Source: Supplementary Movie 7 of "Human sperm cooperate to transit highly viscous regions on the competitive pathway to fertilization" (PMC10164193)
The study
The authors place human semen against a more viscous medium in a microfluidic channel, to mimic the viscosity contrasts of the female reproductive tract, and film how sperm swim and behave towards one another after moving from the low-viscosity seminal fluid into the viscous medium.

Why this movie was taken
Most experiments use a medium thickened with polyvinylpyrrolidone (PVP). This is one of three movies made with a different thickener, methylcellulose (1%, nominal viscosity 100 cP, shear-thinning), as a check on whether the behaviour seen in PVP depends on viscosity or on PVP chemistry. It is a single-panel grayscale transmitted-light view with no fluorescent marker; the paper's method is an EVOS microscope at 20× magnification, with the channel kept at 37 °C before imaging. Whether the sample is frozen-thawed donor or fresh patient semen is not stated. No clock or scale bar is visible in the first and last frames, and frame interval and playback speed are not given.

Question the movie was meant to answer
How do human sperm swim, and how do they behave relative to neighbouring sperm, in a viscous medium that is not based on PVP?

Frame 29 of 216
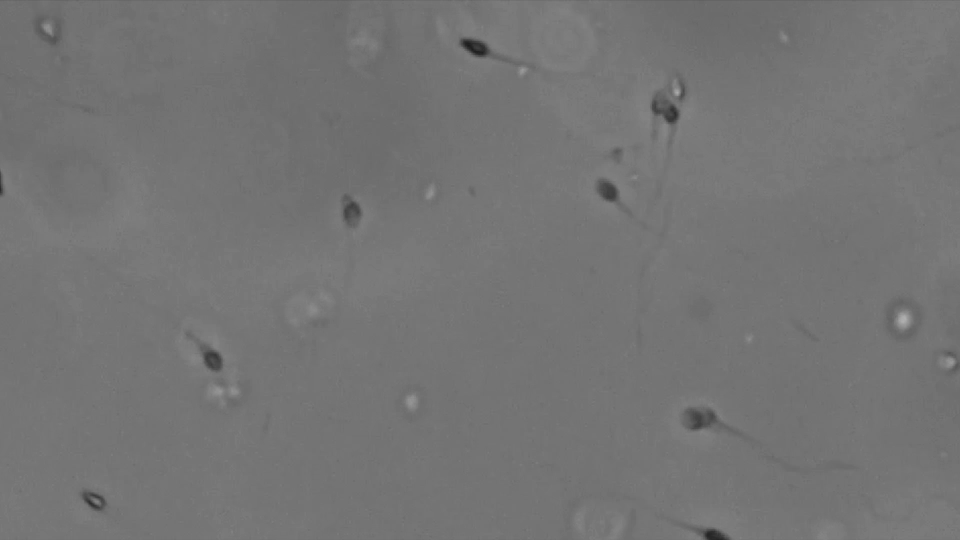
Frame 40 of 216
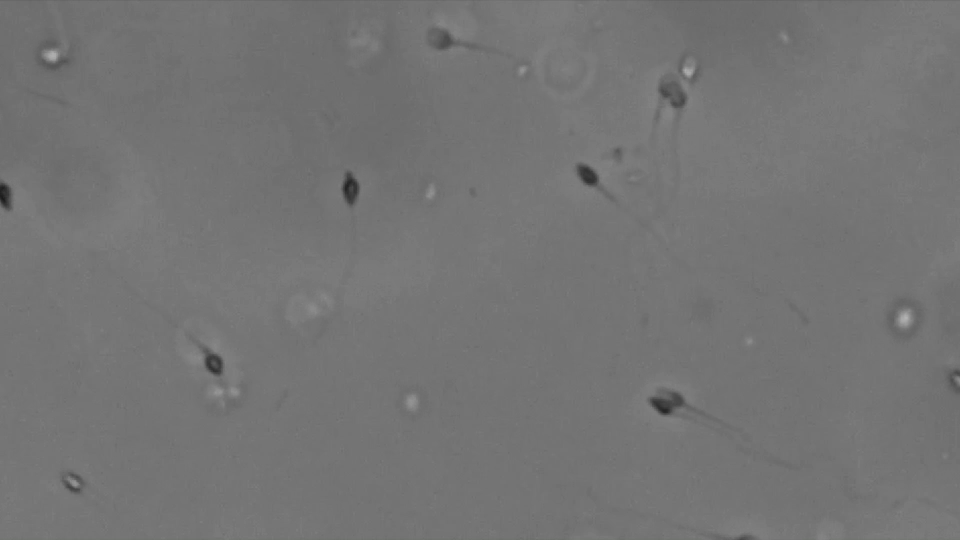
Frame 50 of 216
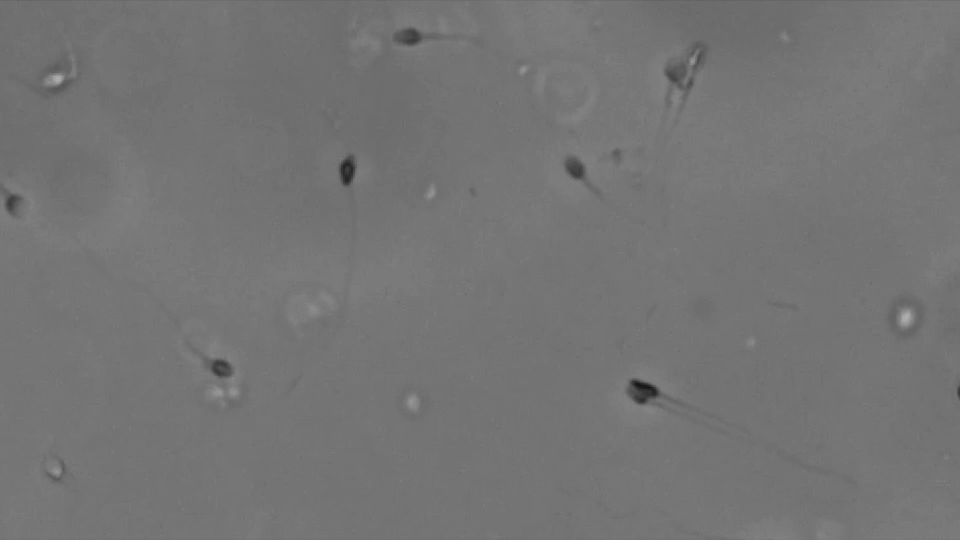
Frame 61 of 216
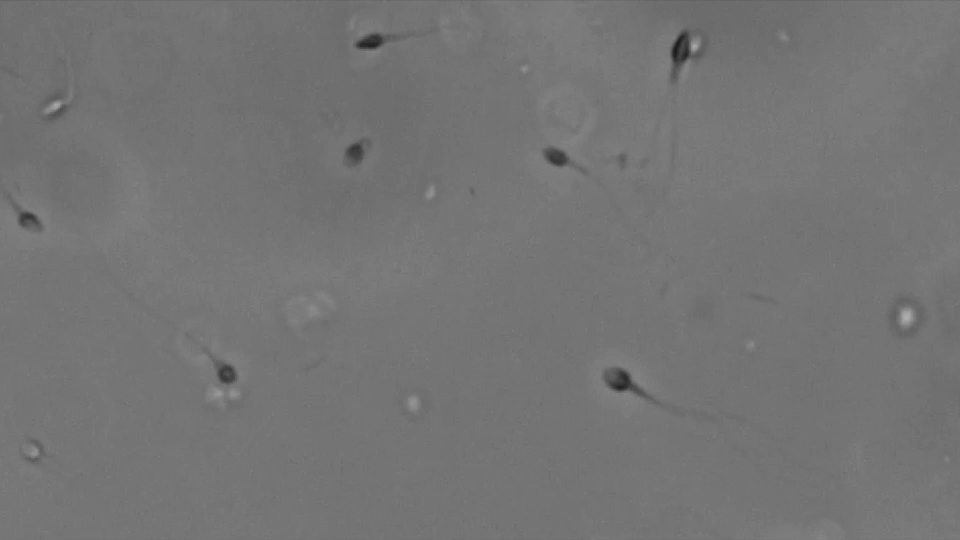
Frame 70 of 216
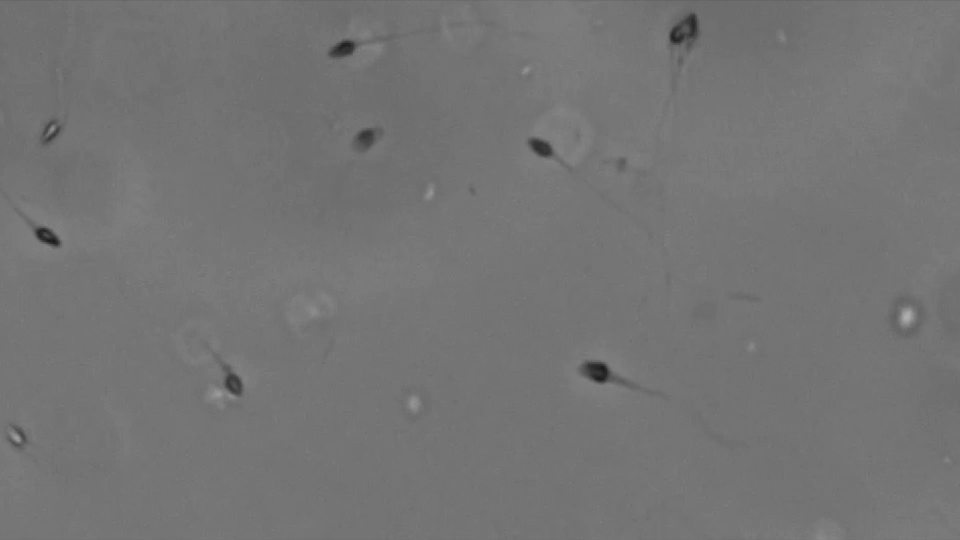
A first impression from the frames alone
Each solitary sperm changes head view at its own fairly regular cadence, so rolling looks periodic rather than erratic or lost. Seen, by eye: the left-edge leader is narrow and dark near frames 69, 90, 111, 128, 151, 171, 192 and 216, about every 21 frames. The lower-left bright-centred swimmer, not described in the notes, shows its dark outline near 19, 30, 43, 56 and 68, about every 12 frames. The downward swimmer repeats every 12-20 frames. The upper left-centre and top solitary cells repeat about every 32-46 frames. Inference: each cell keeps a stable roll or rocking rate that differs about three-fold between cells in the same medium. This weakens the summary's idea of intermittent rolling, though fast flips between held views could still be nonuniform rotation. The spread could reflect cell-specific beat asymmetry, distance from a wall or capacitation state.

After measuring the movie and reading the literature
Some single sperm roll steadily in thick fluid
In thick methylcellulose about half of the single human sperm measured (10 of 18 in two movies) change head view at a regular pace of their own, most likely because they roll, while the others are irregular or were filmed too briefly to tell.

The word 'each' does not hold. Of eight solitary sperm tracked long enough in this movie, four have a cadence that noise rarely imitates, and three survive correction for all the tracks tested.

A human sperm head is a flattened paddle: broad and pale from the face, narrow and dark from the edge. I measured head darkness on the 118 distinct images among the 216 frames. Four of the five named cells pass: the left-edge leader every 20-23 frames, the lower-left cell every 12-13, the top cell every 33-41 and the upper left-centre cell every 37-46. The fifth, the downward swimmer, slows and does not pass (p = 0.085). Three others that the reader did not name also fail, and one of them holds one view late in the movie. The four passing cadences differ about 3.4-fold. Traces of neighbours are uncorrelated, so a shared focus change is unlikely.

Movie 6, in the same thickener, gives six of ten single tracks passing, four after correction; three of its four failures were filmed for about two cycles or fewer. Movie 11 is mixed, and Movies 1, 5 and 9 could not test the point.

Is it rolling? The head leans to alternate sides of its path at successive edge views in seven of eleven tracks; four tracks do not alternate. Flat views match better two cycles apart in seven of nine tracks, some by tiny margins, with two against. Together these favour full turns, with two edge views per turn: about 40-43 frames per turn for the leader and 71-79 for the top cell. Rocking about one flat face is not excluded, and a single focal plane cannot give the direction. In eleven of thirteen tracks the darkness rises more slowly than it falls, which suggests uneven turning, but darkness is not an angle. Why cells differ is untested.

The source paper says that rolling is reduced in viscous medium. I opened all four main figures and Supplementary Fig. 3 and read all the supplementary legends: none shows roll periods or this methylcellulose experiment. The behaviour itself is known. Bull sperm roll at regular intervals read from head brightness, more slowly in viscous medium (PMC8387022). In 1% methylcellulose, 64% of non-capacitated human sperm rotate and 36% do not (PMC10729817), which fits a mix of regular rollers and others. What is left is modest: side-by-side cadences in one field, in file frames, from few cells.

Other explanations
- Rocking +/-90 degrees about one flat face: also gives alternating edge tilt; argued against only by the flat-view parity (7 of 9), so about 10%, not excluded for any single cell.
- Rocking back through the same edge: predicts no alternation; against it 7 of 11 tracks, but 4 of 11 do not alternate, so about 7%.
- Duplicate frames or aliasing: duplicates are real but were removed, and views change gradually over several distinct images; about 2%.
- Shared focus cycle: traces uncorrelated; about 1%.
- Irregular rolling: remains open for M11, M3, M5, M8 and the 4 Movie 6 tracks that do not pass.

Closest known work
Nearest: PMC8387022 (opened by keyword). Bull sperm, rolls timed from head light intensity; one sperm followed for about 40 s gave 0.11 +/- 0.02 s between rolls; viscosity lowers roll frequency and suppression depends on each cell's beat asymmetry. Same readout and same regular-with-jitter rolling. Different: species, thickener (PVP, polyacrylamide).

PMC10729817 (opened by keyword). Human sperm in 1% methylcellulose: 64% rotate, all counterclockwise, 36% do not (non-capacitating). Same species and thickener; no per-cell periods in the passages read.

PMC4354980 (opened by keyword). Mouse: regular intensity peaks at rolls, but aborted rolls also give peaks, so intensity alone does not prove a roll.

Left as new: only the side-by-side cadences of neighbouring human sperm in one methylcellulose field.

Seen in search, not opened: PMC6023239, PMC9790903, PMC4667638.

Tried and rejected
- Minor-axis width as main trace: noisier.
- Dark threshold for the bright-centred cell: broke the track; local-contrast tracker used.
- Earlier claim that 8 Movie 6 heads repeat the effect: it counted tracks with 1-2 intervals; replaced by 6 of 10 on the surrogate test.
- Earlier full-turn range up to 84 frames: rested on a cell (M4) that did not alternate; dropped.
- Cadence against speed: no obvious relation by eye, too few cells.
- Movie 1: first run failed on heavy compression; rerun gave two short tracks.
- Conversion to Hz: no frame rate.

